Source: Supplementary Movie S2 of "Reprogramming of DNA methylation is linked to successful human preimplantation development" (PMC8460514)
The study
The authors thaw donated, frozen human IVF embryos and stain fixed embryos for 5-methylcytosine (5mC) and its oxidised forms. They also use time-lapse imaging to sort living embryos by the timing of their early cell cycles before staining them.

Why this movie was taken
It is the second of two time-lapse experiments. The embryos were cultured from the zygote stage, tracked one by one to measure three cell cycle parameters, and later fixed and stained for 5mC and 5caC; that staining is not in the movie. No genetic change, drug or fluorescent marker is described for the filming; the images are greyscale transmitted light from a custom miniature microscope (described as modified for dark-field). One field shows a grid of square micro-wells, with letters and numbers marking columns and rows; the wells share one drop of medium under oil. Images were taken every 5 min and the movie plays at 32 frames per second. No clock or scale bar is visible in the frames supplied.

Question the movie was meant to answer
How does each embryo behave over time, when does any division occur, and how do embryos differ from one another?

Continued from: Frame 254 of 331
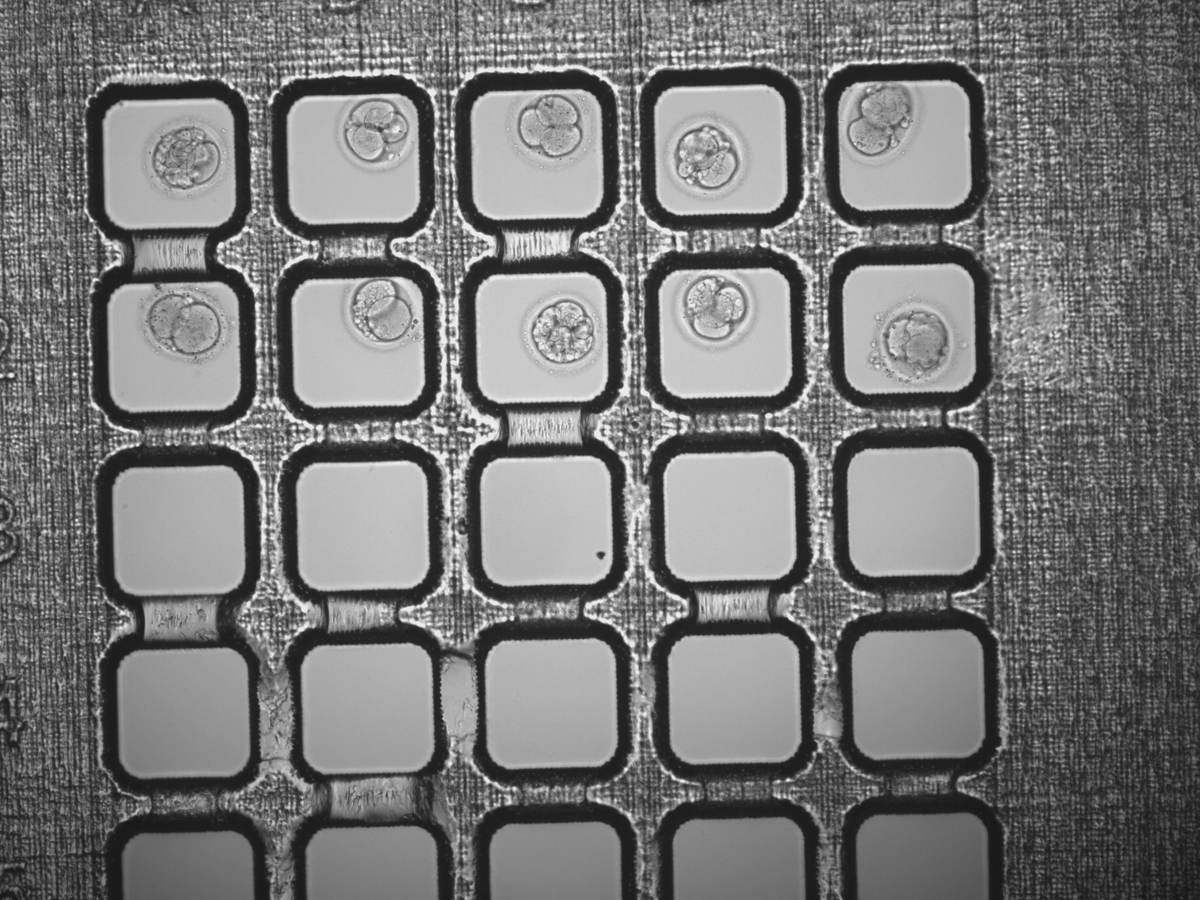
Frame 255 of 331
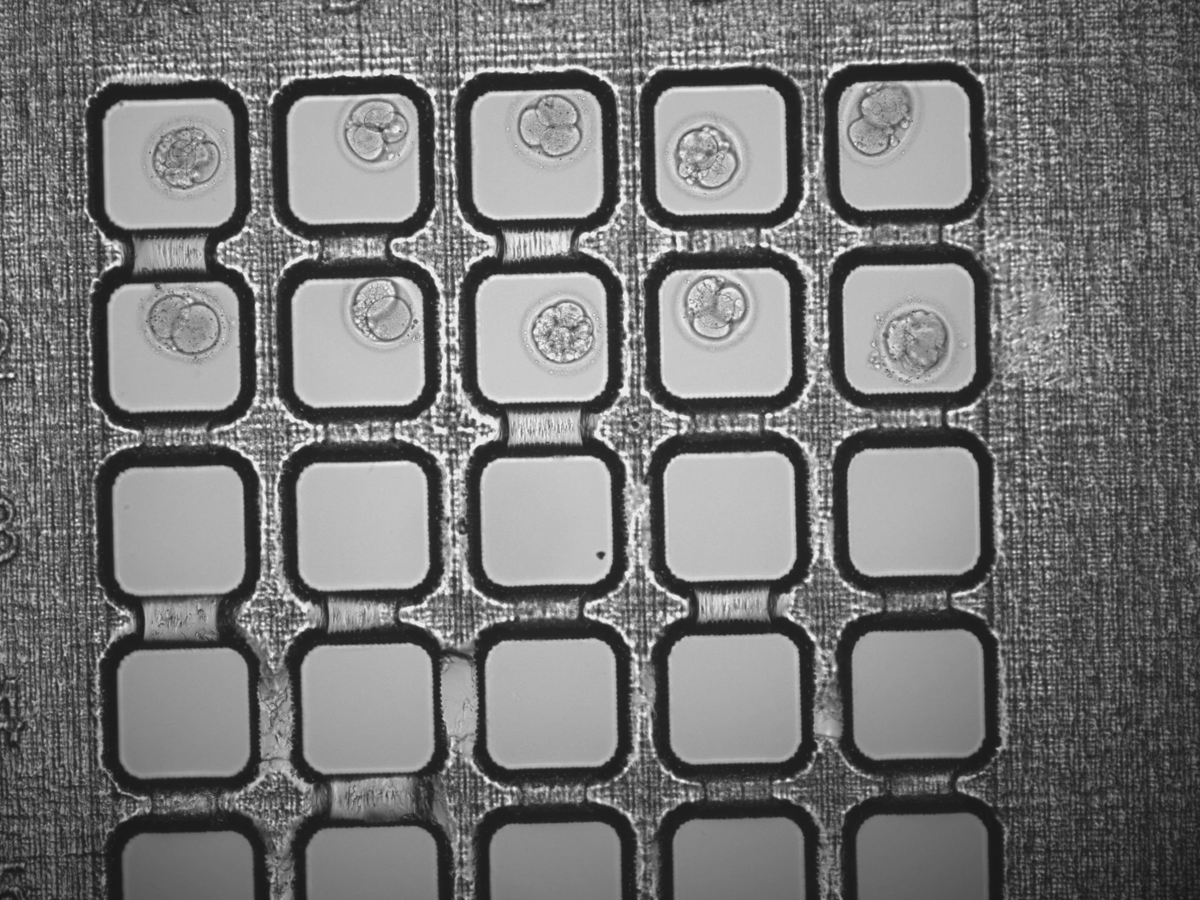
The last embryo in the second row is in the middle of its second cleavage: in about 5 min creases deepen and converge near its centre, where two smooth, overlapping blastomeres lay a quarter of an hour before. Change this fast fits active cytokinesis, with cortical actomyosin probably pulling furrows inward while the cytoplasm flows to fill the new lobes. The creasing spreads over the whole embryo, so both sisters may be dividing nearly together, about 12 h after first cleavage, but no separate daughters have resolved.

The other nine embryos show no clear change. The earliest divider keeps its three clear outlines and the probable fourth, and the second top-row embryo keeps its newly divided cells. The vacuolated embryo also holds its shape, with no fresh furrow. Embryos sharing the same medium thus remain out of step, consistent with each running its own cell cycle clock.

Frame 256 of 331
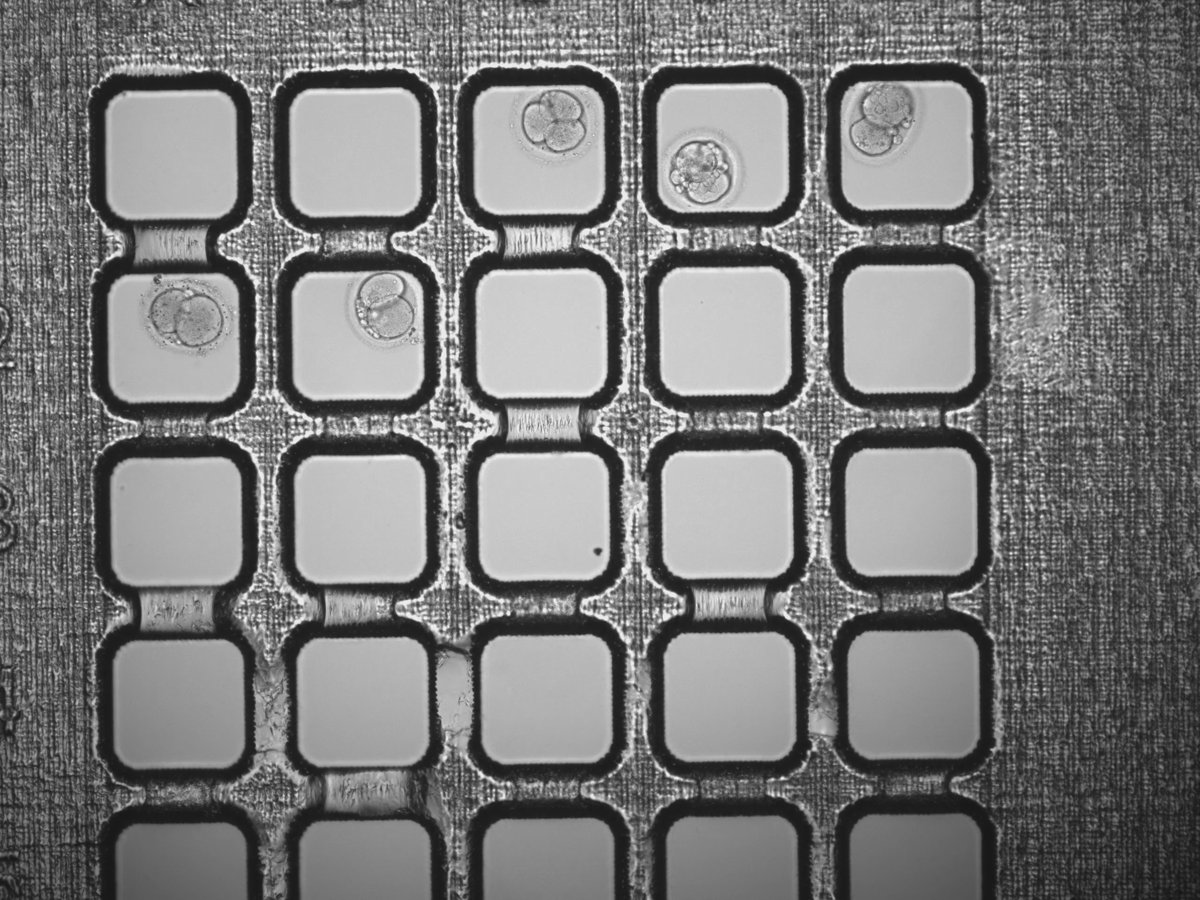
Five embryos leave the wells in this single step: the first two of the top row and the last three of the second. A cleaving embryo has no means of leaving its well, and death would leave its zona behind, so they were almost certainly lifted out, probably for fixation and methylation staining. Three of the five had just entered or passed a second cleavage. Their record ends before the last second-row embryo's furrows resolve into daughters, and before the earliest divider's probable fourth cell can be confirmed.

The five left behind show no clear new division. The first two second-row embryos still have two main blastomeres, and the third top-row embryo keeps about three large profiles. The fourth top-row embryo, still two large blastomeres among fragments, has moved and turned. The second in the second row also presents a new angle: the blastomere that looked full of vesicles now looks smooth, so those were probably fragments lying over it. Handling could explain both. Filming may have paused here, so this step could exceed 5 min, and later timings are less certain.

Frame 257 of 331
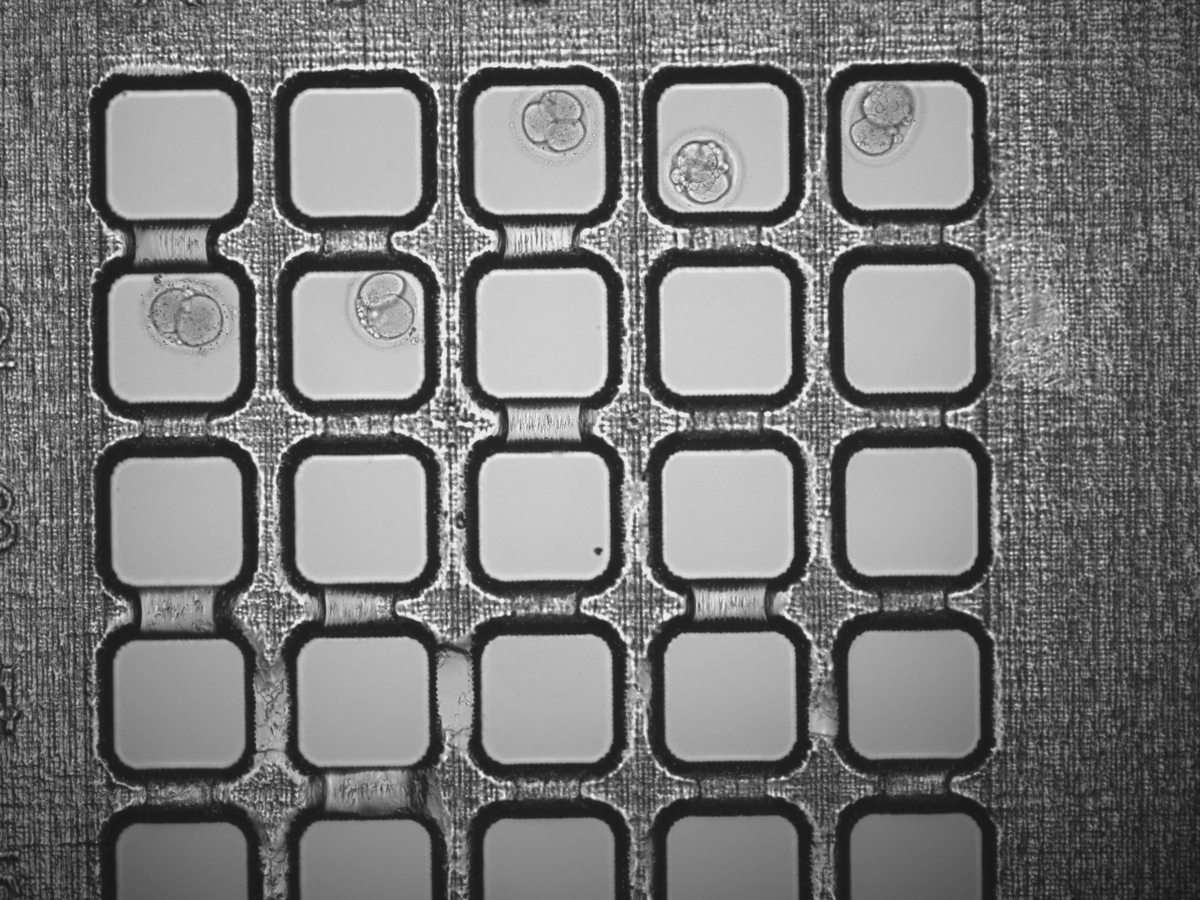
The five remaining embryos show no clear new division over this step, and none has a fresh furrow. The first two of the second row keep two main blastomeres, the third of the top row keeps three large, smooth-edged profiles, and the vacuolated embryo keeps its two-lobed outline. The fourth top-row embryo remains two large blastomeres among fragments, with only a slight shift.

The embryos now hold their new positions and angles, which supports handling, rather than their own movement, as the cause of the previous step's turns. Their stillness is compatible with interphase between cleavages, when blastomeres would be copying DNA unseen, but one step cannot distinguish that from arrest. Handling has caused no immediate visible collapse or lysis, although slower effects on the cell cycle could still appear.

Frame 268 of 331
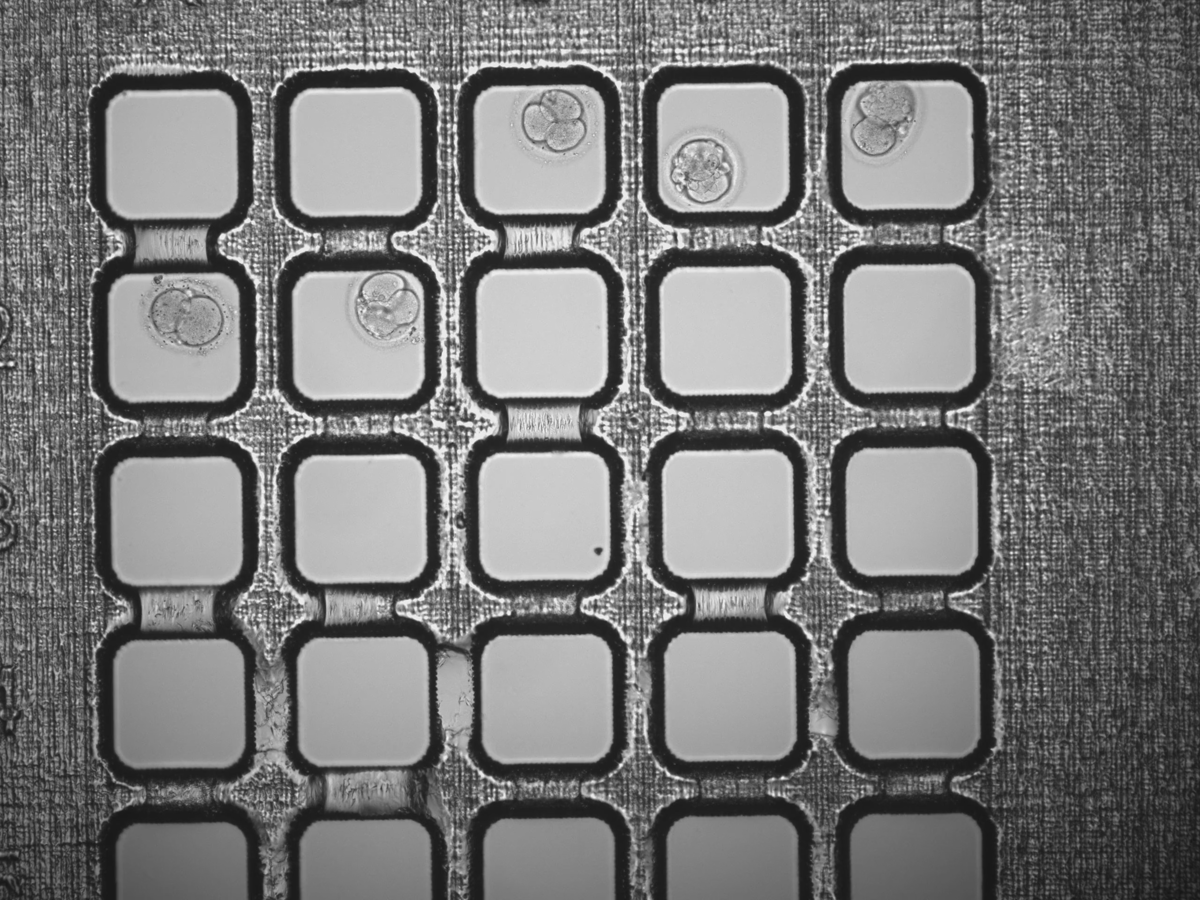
The second embryo of the second row enters its second round of cleavage: its lower blastomere is pinching in two while the upper one stays whole. The blastomere is still rounded until about 10 min before the end of the interval, then it lengthens and a deep furrow gives it a waist, though the two halves are still joined. Anaphase probably came just before, with the spindle midzone placing an actomyosin ring that is now closing. The gap since first cleavage is a little under 12 h (longer if filming paused), close to that of the earliest divider, so disordered, fragmenting first cytokinesis did not stop this blastomere from cycling again. Handling did not block it either. If the sister follows, the lag will measure synchrony.

The first second-row embryo remains two-celled, and the third top-row embryo keeps three profiles. The fragmented embryo barely changes. The vacuolated embryo shifts its lobes and nearby fragments slightly, but shows no clear new furrow.

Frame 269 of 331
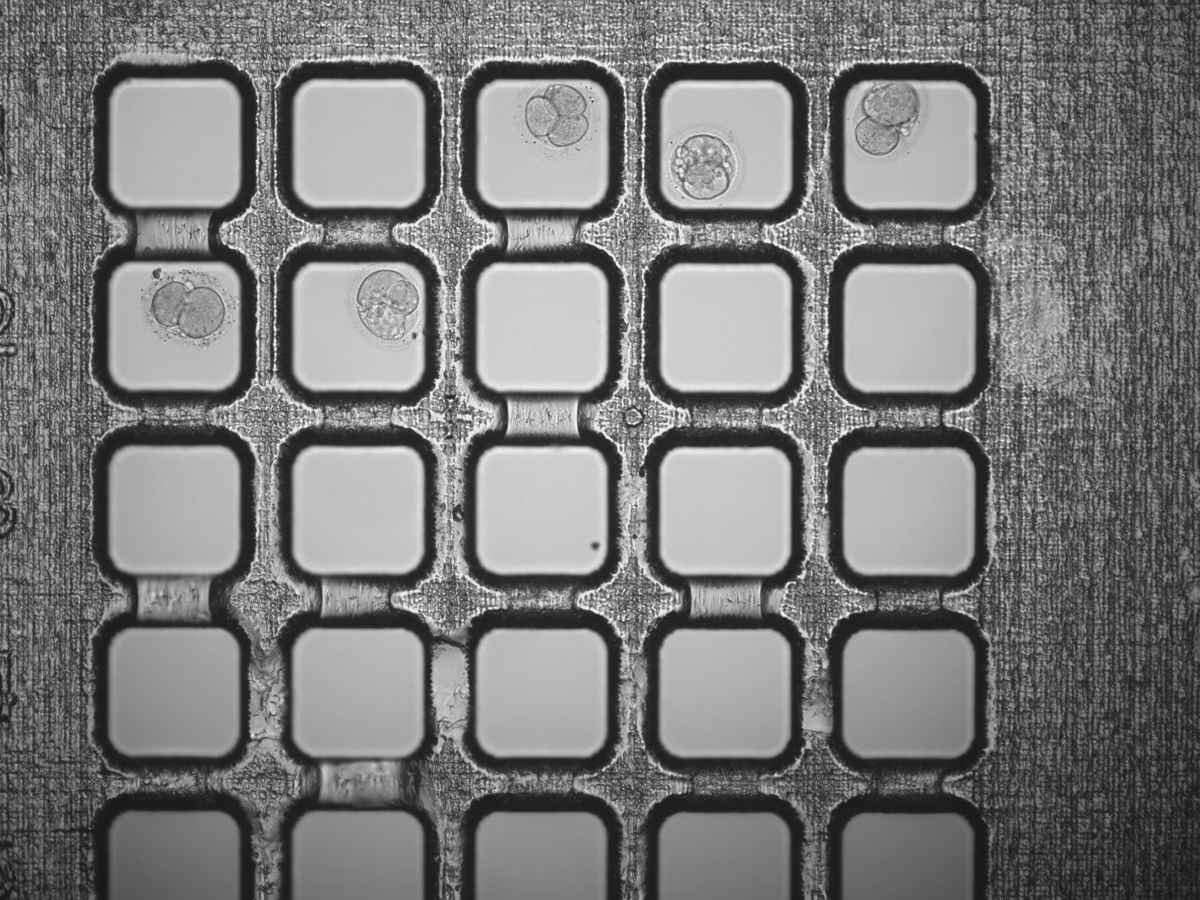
The division under way in the second embryo of the second row appears to advance across this step. The waisted blastomere is replaced by a rounded smaller cell beside the large undivided sister, and a lower part, presumably its other daughter, whose surface looks packed with vesicle-like compartments. Blebbing of this kind is common around cytokinesis, when cortical actomyosin is redistributed and the membrane bulges where it is weak. Fragments from its first cleavage lie in the same place, so some of the compartments may be those. Three cells are therefore likely, with the lower one still hard to outline.

The whole well grid shifts and the focal plane changes at once, though no embryo is removed, so renewed handling and another pause in filming are likely. The division may thus have had more than 5 min to proceed.

The other four do not divide. The new plane shows the fourth top-row embryo as two large blastomeres ringed by many rounded fragments, which supports cytoplasm lost to fragmentation. The first second-row embryo stays two-celled, the third top-row embryo keeps three smooth profiles, and the vacuolated embryo keeps its two lobes.

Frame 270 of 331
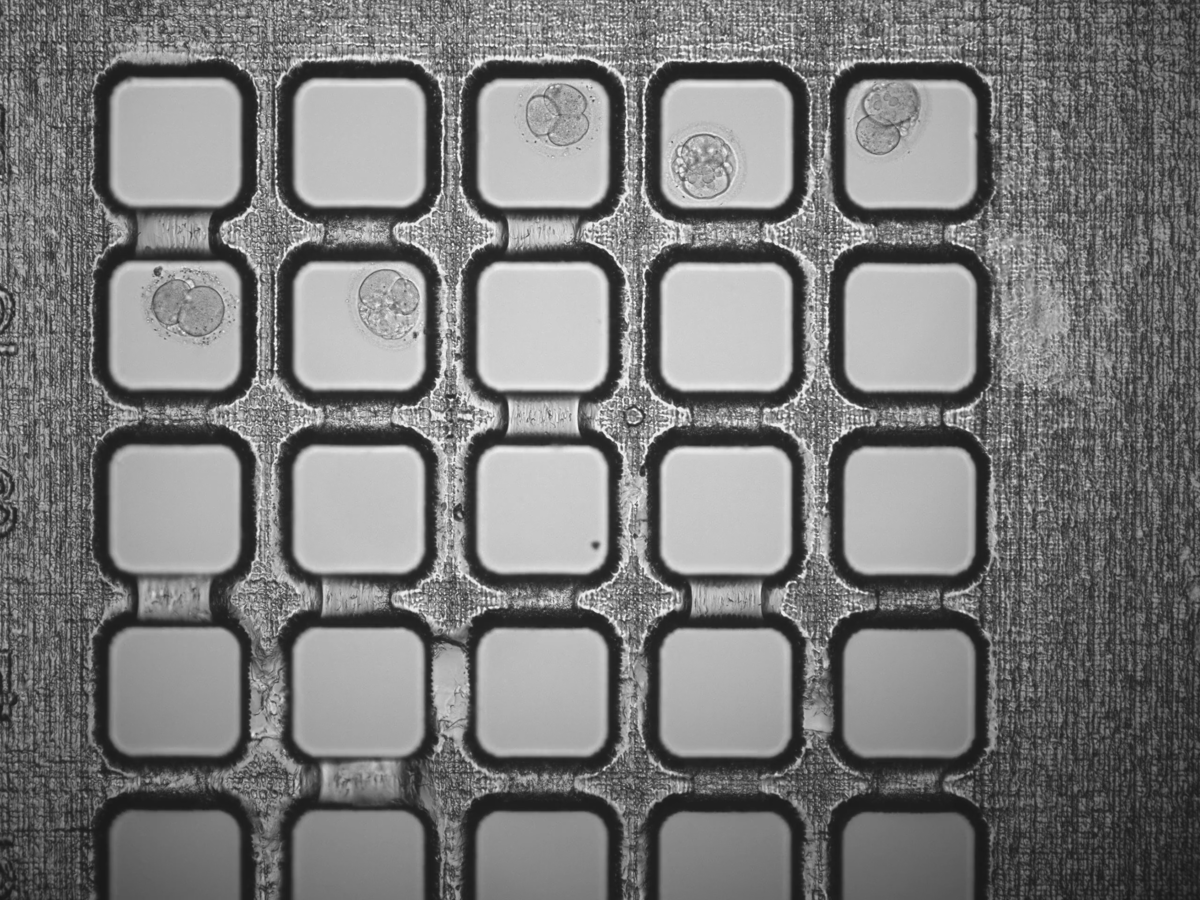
No new furrow appears in any of the five embryos over this step. In the second embryo of the second row, the large blastomere and the newly rounded daughter beside it stay in place, with the boundary between them slightly sharper. The lower daughter is still covered in vesicle-like compartments after the well grid has settled, so they are not a momentary blur. They fit blebs that have not yet retracted after cytokinesis, mixed with older fragments; a disrupted cell beneath would look similar.

The fourth top-row embryo keeps its fragments around two large blastomeres, with changes in edge contrast small enough to be focus. The first second-row embryo stays two-celled, the third top-row embryo keeps three smooth profiles, and the vacuolated embryo keeps two lobes. Intact outlines argue against immediate lysis, but one step cannot tell interphase from arrest.

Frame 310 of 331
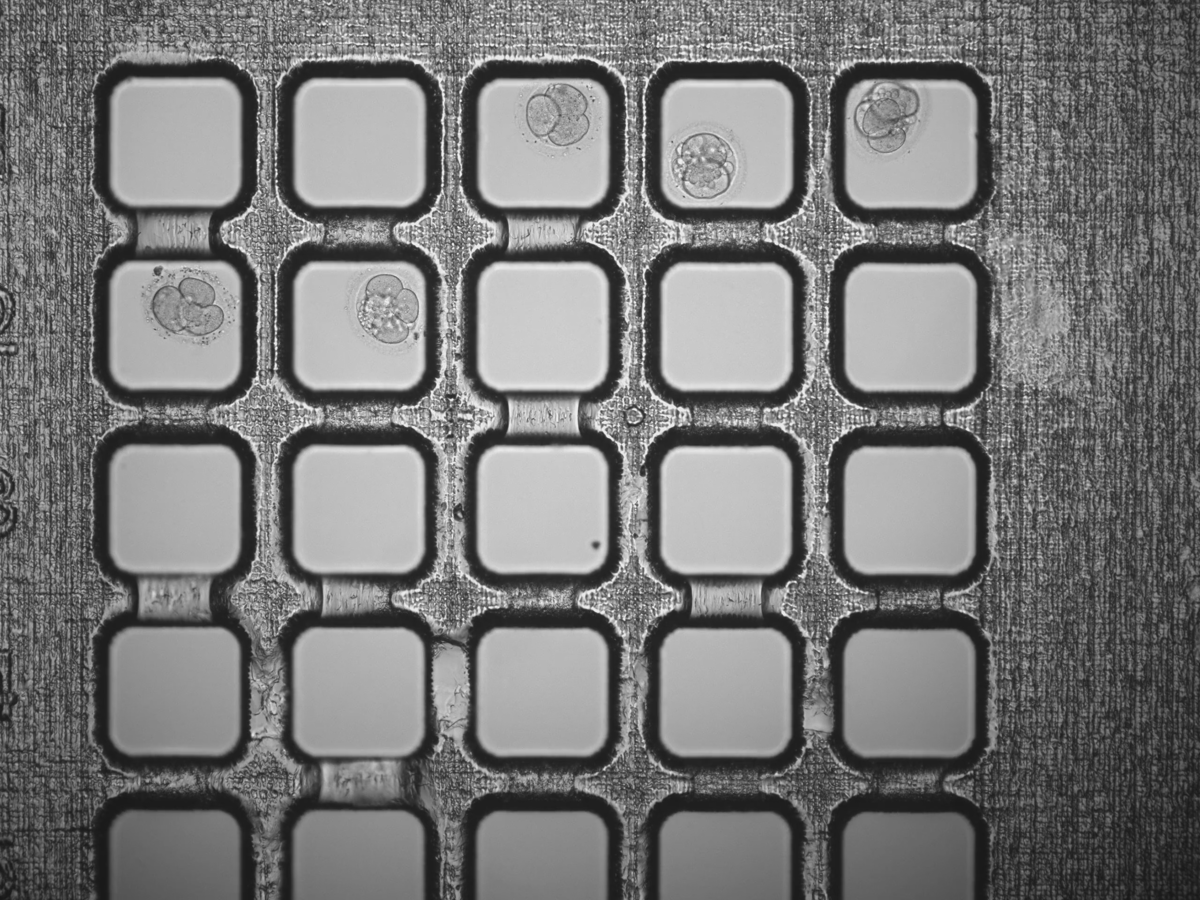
Second cleavage now reaches more of the remaining embryos, each on its own schedule. The first second-row embryo stays two-celled for over 2 h, then one blastomere divides within about 25 min while its sister stays whole, giving at least three cells. This comes just under 12 h after first cleavage (longer if filming paused), enough for another round of DNA replication and mitosis.

The vacuolated embryo holds two lobes for about 1.5 h. Its vesicle-filled blastomere then ruffles and divides over some 25 min, and the other pinches in two about an hour later, leaving around four overlapping cells. These second divisions come some 14 and 15 h after its first, slower than its neighbours.

In the second embryo of that row, the bubbling lower daughter becomes smooth within about 35 min, as expected when unstable cortical actomyosin settles and transient blebs retract; some fragments remain beside it. The large upper blastomere then bubbles in turn, nearly 2 h after its sister's furrow, and a clearly smaller smooth cell remains in its place beside a bubbly mass, so it has probably divided too, making about four cells. The third top-row embryo still shows three profiles, and the fragmented fourth shifts internally without a clear division.

